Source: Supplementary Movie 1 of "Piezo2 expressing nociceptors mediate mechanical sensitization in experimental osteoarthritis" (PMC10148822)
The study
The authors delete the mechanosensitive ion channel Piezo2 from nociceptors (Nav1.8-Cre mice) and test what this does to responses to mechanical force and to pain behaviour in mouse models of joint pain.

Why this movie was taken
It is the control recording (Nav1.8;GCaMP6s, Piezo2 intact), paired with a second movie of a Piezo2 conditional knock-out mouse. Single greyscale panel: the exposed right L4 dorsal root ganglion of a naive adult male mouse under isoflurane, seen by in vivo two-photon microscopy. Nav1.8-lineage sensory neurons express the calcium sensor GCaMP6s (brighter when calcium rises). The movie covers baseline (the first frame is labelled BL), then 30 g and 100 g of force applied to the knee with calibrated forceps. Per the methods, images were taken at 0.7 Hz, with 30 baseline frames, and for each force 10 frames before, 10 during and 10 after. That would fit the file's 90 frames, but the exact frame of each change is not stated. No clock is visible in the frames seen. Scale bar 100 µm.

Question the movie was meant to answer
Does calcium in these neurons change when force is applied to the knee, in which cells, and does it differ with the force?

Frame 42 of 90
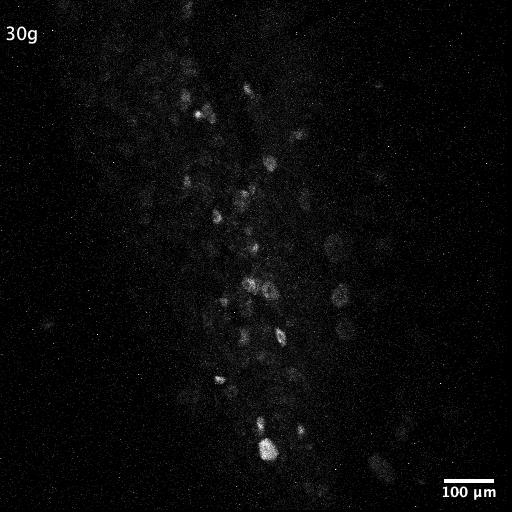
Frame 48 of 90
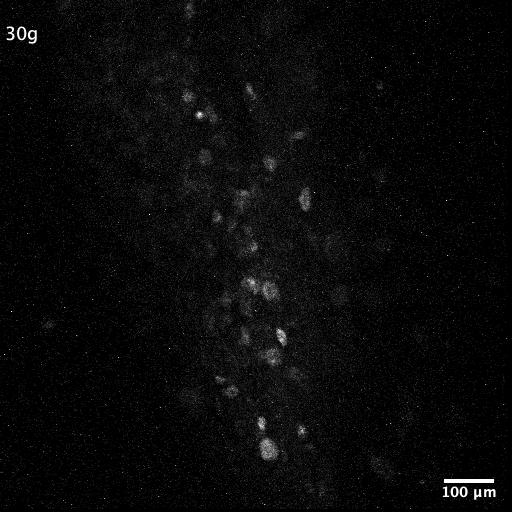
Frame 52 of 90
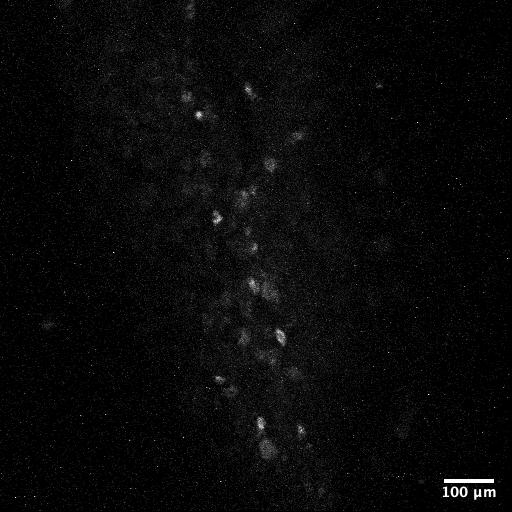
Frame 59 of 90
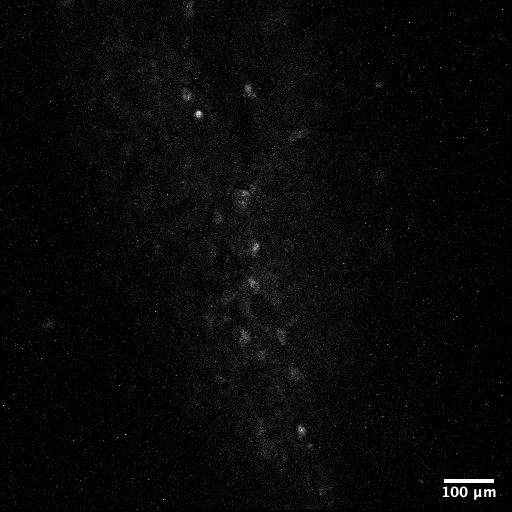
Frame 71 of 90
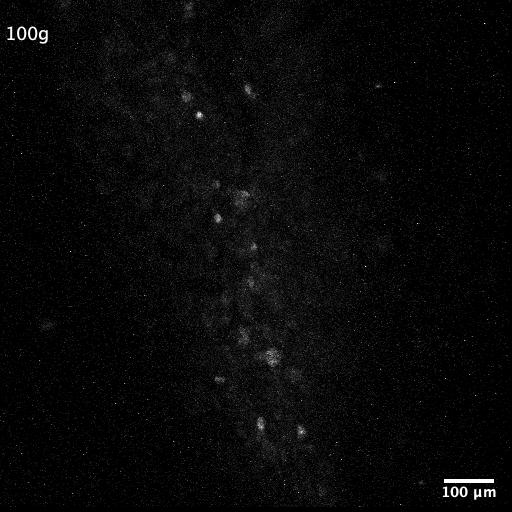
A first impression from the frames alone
The strongest shared responder fires for less time at 100 g than at 30 g and quiets while the squeeze continues. Frames: at 30 g the soma is bright from about frame 42, peaks again near frame 49 and falls after release. At 100 g it peaks near frame 76, loses about half its signal by frame 77 and is faint by frames 78-79, with the label still on. Its decay resembles the fall after the 30 g release. Established: GCaMP6s decays over seconds, so such a fall needs spiking to stop or slow strongly. Inference: this afferent may signal a limited force range, with strong compression causing depolarisation block, conduction failure or local ischaemia, or it may adapt after the first trial. Its neighbours stay bright, so a complete loss of force is unlikely, although a local shift of the forceps is possible.

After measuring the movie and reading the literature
One sensory neuron quiets early during harder squeeze
In one mouse, one large sensory neuron stayed bright through a gentle knee squeeze but dimmed midway through a harder one; with one hand-delivered squeeze of each strength and no force trace, adaptation or a shifted grip explains this at least as well as a neuron tuned to gentle force.

No test of cause is possible here: each force was given once, by hand, without a force trace, repeat, spikes or reference dye. What follows concerns one neuron in one mouse.

A large neuron low in the ganglion responds to both knee squeezes with similar peak brightness but for different times. At 30 g it is above half-peak in frames 42-50, to the end of the label. At 100 g it is above half-peak only in frames 75-76 and is near rest by 78, with the label on until 80. The first reader was right, except that the peak is at 75 and the 30 g response sags to half at frame 48 before rebounding.

The fall is real in the pixels. The cell keeps its place and outline, saturation is negligible, and a steady cell 38 px away does not dim at frames 77-80. Its time course resembles the fall after the 30 g release, so a strong drop in firing is a fair inference. One result keeps a local focus effect alive: all 3 responders in the lowest field quit early, against 5 of 27 elsewhere.

The meaning is less striking. The two squeezes drew in different cells: of 48 responding regions, 15 answered both, 8 only 30 g and 25 only 100 g. The neuron was among the first 7 of 18 at 30 g, yet started after 24 of 31 at 100 g, which suggests its ending was loaded differently. Fading during a squeeze is common: 8 of 30 regions at 100 g, this one included, and 6 of 14 at 30 g. One cell shows the reverse pattern, fading at 30 g and holding at 100 g. Among cells answering both forces, 10 lasted longer at 100 g and 5 shorter. The pattern of holding at 30 g and quitting at 100 g was found in 2 regions, the second with an unstable baseline.

I favour a change in local load, adaptation, or both (about 75%). Against this, only 1 of 29 regions clearly shares the 30 g sag, so grip wobble is just a hint; peak size is preserved, which argues against fatigue; and 22 of 30 regions stay bright, which excludes a full release. Force tuning or block (about 10%) and a focus shift (about 10%) remain open.

The paper does not discuss this, but the leftmost column of its heatmap appears to be this cell, and it shows a cell active only at 30 g. Nav1.8 fibres that stop during a held stimulus are known for light in skin, although most adapt slowly to force. This is an ordinary single-cell event until repeated squeezes with recorded force say otherwise.

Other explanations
1. Limited force range, depolarisation block, conduction failure or local ischaemia: about 10% together, about 5% for true force tuning. For: this cell quits while 22 of 30 regions persist. Against: the sustained-at-30, fading-at-100 pattern is found in 2 regions only, this soma and small cell (424,260) (0.86 to 0.12; 0.85 to 0.11), the latter with unstable baseline; among both-force regions 10 of 15 last longer at 100 g and 5 shorter. The needed tests (randomised repeats, force trace, spikes) cannot be run.
2. Adaptation or carry-over from trial one: part of the 75%. For: 6 of 14 regions fade even at 30 g. Against: full peak, and at least 3 min recovery stated.
3. Local axial focus shift: about 10%. For: 3 of 3 low-field responders fade against 5 of 27 elsewhere. Against: a steady landmark 38 px away does not dim at frames 77-80, outline unchanged, 0.3 NA lens. One plane only, so not excluded.
4. Saturation, scaling, bleaching, splice: under 5%. The abrupt changes in background and content lie at frames 31 and 61, not 76.

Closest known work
Nearest opened: PMC10148822 (source), which appears to plot this cell in Fig. 2d and shows a 30g-only cell, without comment. Left as new: only a description of one cell's shorter 100 g response. PMC9990257 (opened at passages): Nav1.8-ChR2-positive skin afferents; most are slowly adapting to sustained force, but sustained light gave rapidly adapting firing in 23 of 24 Aβ and 13 of 18 Aδ fibres. Same: Nav1.8 afferents can stop during a held stimulus; differs: skin, ex vivo, spikes, light. Note that their slow adaptation to force speaks against a simple adaptation account. PMC13254814 (opened at passages): bladder afferents that plateau with pressure and rare constitutively firing units inhibited by noxious stimuli; differs in organ and pattern. PMC5106201 (opened at passages): in vivo GCaMP DRG responses to paw pinch/von Frey; no graded held knee force in those passages. PMC12863872, PMC11058805: search abstracts only, not opened.

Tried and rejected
Drift, outline change, saturation, splices: none explains the fall. Focus: landmark steady, but 3 of 3 low-field responders quit, so focus is weakened, not excluded. Population shortening at 100 g: not found, 10 longer and 5 shorter of 15. Uniqueness of early quitting: rejected, 8 of 30 at 100 g and 6 of 14 at 30 g. Shared grip wobble at 30 g: weak, 1 of 29. Knock-out movie too sparse. Searches found no force-limited joint afferent; they match titles and abstracts only.

